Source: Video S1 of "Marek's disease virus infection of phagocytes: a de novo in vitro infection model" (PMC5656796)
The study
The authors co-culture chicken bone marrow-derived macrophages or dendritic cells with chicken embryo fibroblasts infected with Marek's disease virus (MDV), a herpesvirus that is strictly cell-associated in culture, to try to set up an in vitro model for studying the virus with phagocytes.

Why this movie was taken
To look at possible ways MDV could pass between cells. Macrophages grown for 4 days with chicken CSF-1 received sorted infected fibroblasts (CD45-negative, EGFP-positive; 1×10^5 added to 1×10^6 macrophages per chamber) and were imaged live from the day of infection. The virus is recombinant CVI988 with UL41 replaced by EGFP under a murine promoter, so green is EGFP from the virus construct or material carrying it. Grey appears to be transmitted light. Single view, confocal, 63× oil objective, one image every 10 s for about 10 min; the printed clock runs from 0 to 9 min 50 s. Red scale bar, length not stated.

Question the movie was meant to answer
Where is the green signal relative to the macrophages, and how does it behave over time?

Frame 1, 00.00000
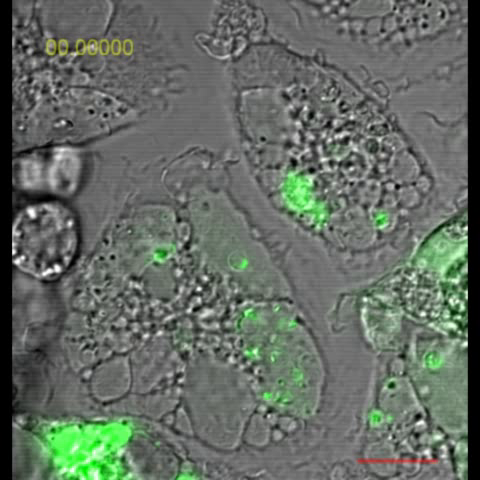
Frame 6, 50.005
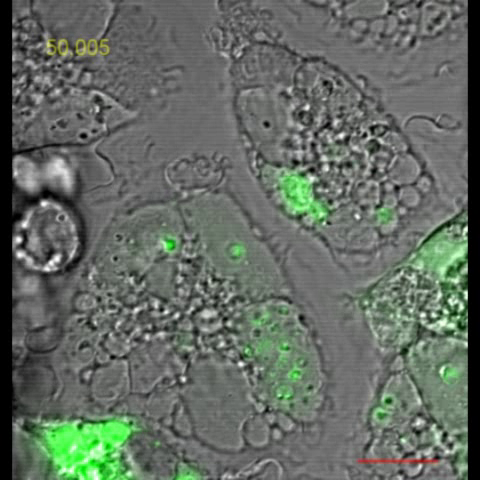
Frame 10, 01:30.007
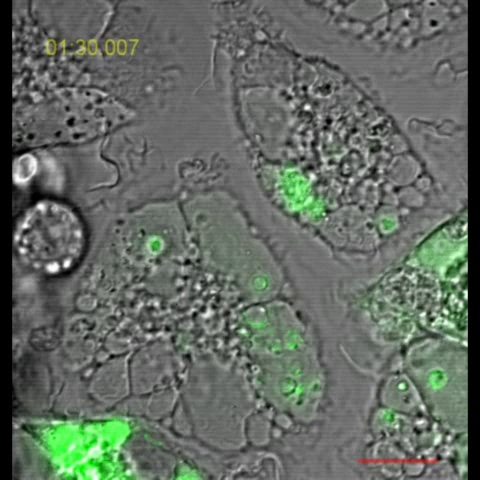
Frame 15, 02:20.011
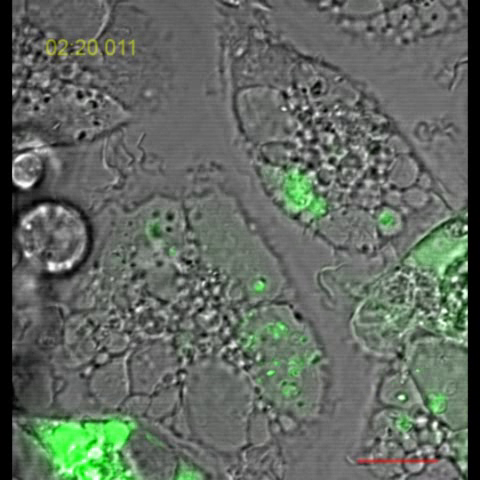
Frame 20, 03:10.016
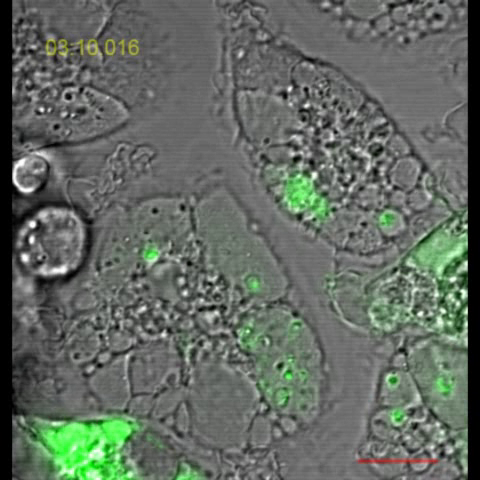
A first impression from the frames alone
A vigorously ruffling cell carries EGFP in its moving cytoplasm, with a smooth EGFP-rich domain beside it. Seen: EGFP fills the granular body and enters loops, veils and lobes as they form, most clearly in frames 31-39. Ruffles of the neighbouring macrophages show none. A smooth area farther back is brighter than the granular part and keeps its place. Known: free EGFP can fill cytoplasm and nucleus, and macrophages ruffle strongly. Inference: EGFP may be in the cytosol of a productively infected macrophage or a macrophage-fibroblast fusion product, instead of only in a phagosome. The smooth domain could be a nucleus or an EGFP-loaded vacuole. A ruffling infected fibroblast remains possible, and the movie cannot tell these apart.

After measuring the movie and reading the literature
One ruffling cell carries EGFP throughout its cytoplasm
One ruffling, vacuole-filled cell has green protein in its cytoplasm and, more strongly, in what is probably its nucleus, as expected of a cell that makes or has received free EGFP rather than one that has only swallowed green debris; the paper already reports this pattern for infected macrophages.

What the movie cannot test comes first: no macrophage marker, DNA stain, viral protein or fusion label is present. Cell type, nucleus and infection are therefore inferred, and the case rests on one cell, cut by the frame edge.

What is seen is solid. The cell throws out ruffles for ten minutes and green goes into them in 60 of 60 frames. Its ruffle pixels average 13.6 green units. Six boxes on neighbours' ruffles and filaments give 0 to 1.3; a seventh, touching this cell and a green phagosome, gives 3.6.

The first reader's account needs a correction. The round granular body is not filled with EGFP. It is the dimmest part, 0.24 of the smooth domain, and green passes round it. It looks like a cluster of vacuoles or an engulfed body in green cytosol.

The smooth domain is probably the nucleus (0.8). Its pattern barely changes between frames (correlation 0.95), whereas a neighbour's green vacuole is restless (0.24). One round spot, ringed in transmitted light, stays put in 60 of 60 frames and could be a nucleolus. This evidence has limits. A control window lower in the same domain also dips in 39 of 60 frames, though less deeply, and the spot is not clear in the second movie. The domain is 1.63 times brighter than the cytoplasm, while free EGFP is evenly shared in COS-7 cells; dark vesicles may account for this. A still vacuole loaded with EGFP remains possible.

So EGFP is very probably free in this cell's cytosol, not only enclosed in a phagosome. Which cell it is stays open. It looks like the CD45-stained infected macrophages of Fig. 2a,b, but infected fibroblasts were added that day and one of them is possible at about 0.3. Fusion or bulk transfer is possible too; VZV, another alphaherpesvirus, fills axons with GFP without new protein synthesis. 'Productive' infection cannot be read from EGFP, whose promoter is independent of viral genes; Fig. 3 shows viral transcripts in sorted populations, not in this cell.

In the second movie one large cell again has green ruffles, dark vacuoles and a smooth bright domain.

The source paper already reports EGFP throughout cytoplasm and nucleus but not in vacuoles, with a marker, and green processes in Video S2. For Video S1 it mentions only particles in vacuoles. What is left as new is a live view of a reported pattern in one unremarked cell, and a caution: nuclear EGFP alone cannot tell infection from fusion.

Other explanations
1) Ruffling infected fibroblast from the inoculum. For: EGFP-positive fibroblasts were added and imaging began that day; fibroblasts can ruffle (established knowledge). Against: vacuole-packed macrophage-like body. Untested; about 0.3. 2) Macrophage-fibroblast fusion or bulk transfer of EGFP. For: would give this picture; VZV, another alphaherpesvirus, fills axons with GFP within 2 h without new protein synthesis. Against: no second nucleus or fusion event seen in 10 min, but half the cell is out of frame. About 0.15. 3) Infected macrophage left in the sorted fibroblasts, or another cell. For: fibroblast cultures hold 8% KUL01-positive cells. Against: CD45-negative sorting; infected ones are 0.07% of cells. About 0.05. (Rivals 1-3 and the 0.5 above sum to 1.) Separately: 4) smooth domain is an EGFP-loaded vacuole. For: neighbours have smooth, dimly green vacuoles; 1.63-fold excess; spot not unique by dip search. Against: pattern correlation 0.95 against 0.24 in such a vacuole, and cytosol is green too. A still, uniformly loaded vacuole is not excluded. About 0.17. 5) Autofluorescence, grey spill or haze. Against: granular body has strong grey contrast yet least green, and green-grey correlation there is 0.06; neighbours near zero. For: faint green of 0.7-1.3 in some neighbour boxes. Below 0.03.

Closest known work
NEAREST: PMC5656796 (source, opened): same diffuse cytoplasm-plus-nucleus, vacuole-free EGFP in CD45-stained macrophages at 3 days, and green processes in Video S2. What is left as new: only that one unremarked cell in Video S1 shows it live, with green entering ruffles over 10 min. PMC6409778 (opened, passages): same virus and co-culture, 11-38% infected at 1 day by flow cytometry; no such live cell in the passages read. PMC2843706 (opened, passages): soluble EGFP equal in nucleus and cytoplasm of COS-7 cells, no virus. PMC4431828 (opened, passages): VZV-infected cells pass GFP in bulk to axons without new protein synthesis; neurons, not macrophages. PMC10067447 (opened, passages): HIV-infected T cells fuse with macrophages, giving homogeneous GFP; other virus, human cells. PMC11507850 (ruffle review): search result only, not opened.

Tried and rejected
First nucleolus search stuck in the window corner: discarded. Registration on the nucleus region drifted up to 12 px; its ratio (0.80) is not used, and its radial profile was nearly flat (48.8-50.4), against a sharp spot. Dip controls weakened the spot as evidence: 39/60 in the lower window; only its fixed position stands out. In movie 2 the spot test did not give a clear nucleolus, and one neighbour ruffle box was faintly green (4.6), another 0.2, against 25-28 in the green cell. Lower-right vacuole pattern correlation could not be computed (constant frames). Slower loss in the smooth domain (0.96) than in a phagosome box (0.60) and rear cytoplasm (0.84) was not used as a test of soluble EGFP: fading, motion, focus and compression cannot be separated, and unequal loss in nucleus and cytoplasm does not favour one freely mixing pool. Six searches found no live study of EGFP in ruffles of MDV-infected macrophages; that is not proof of absence.

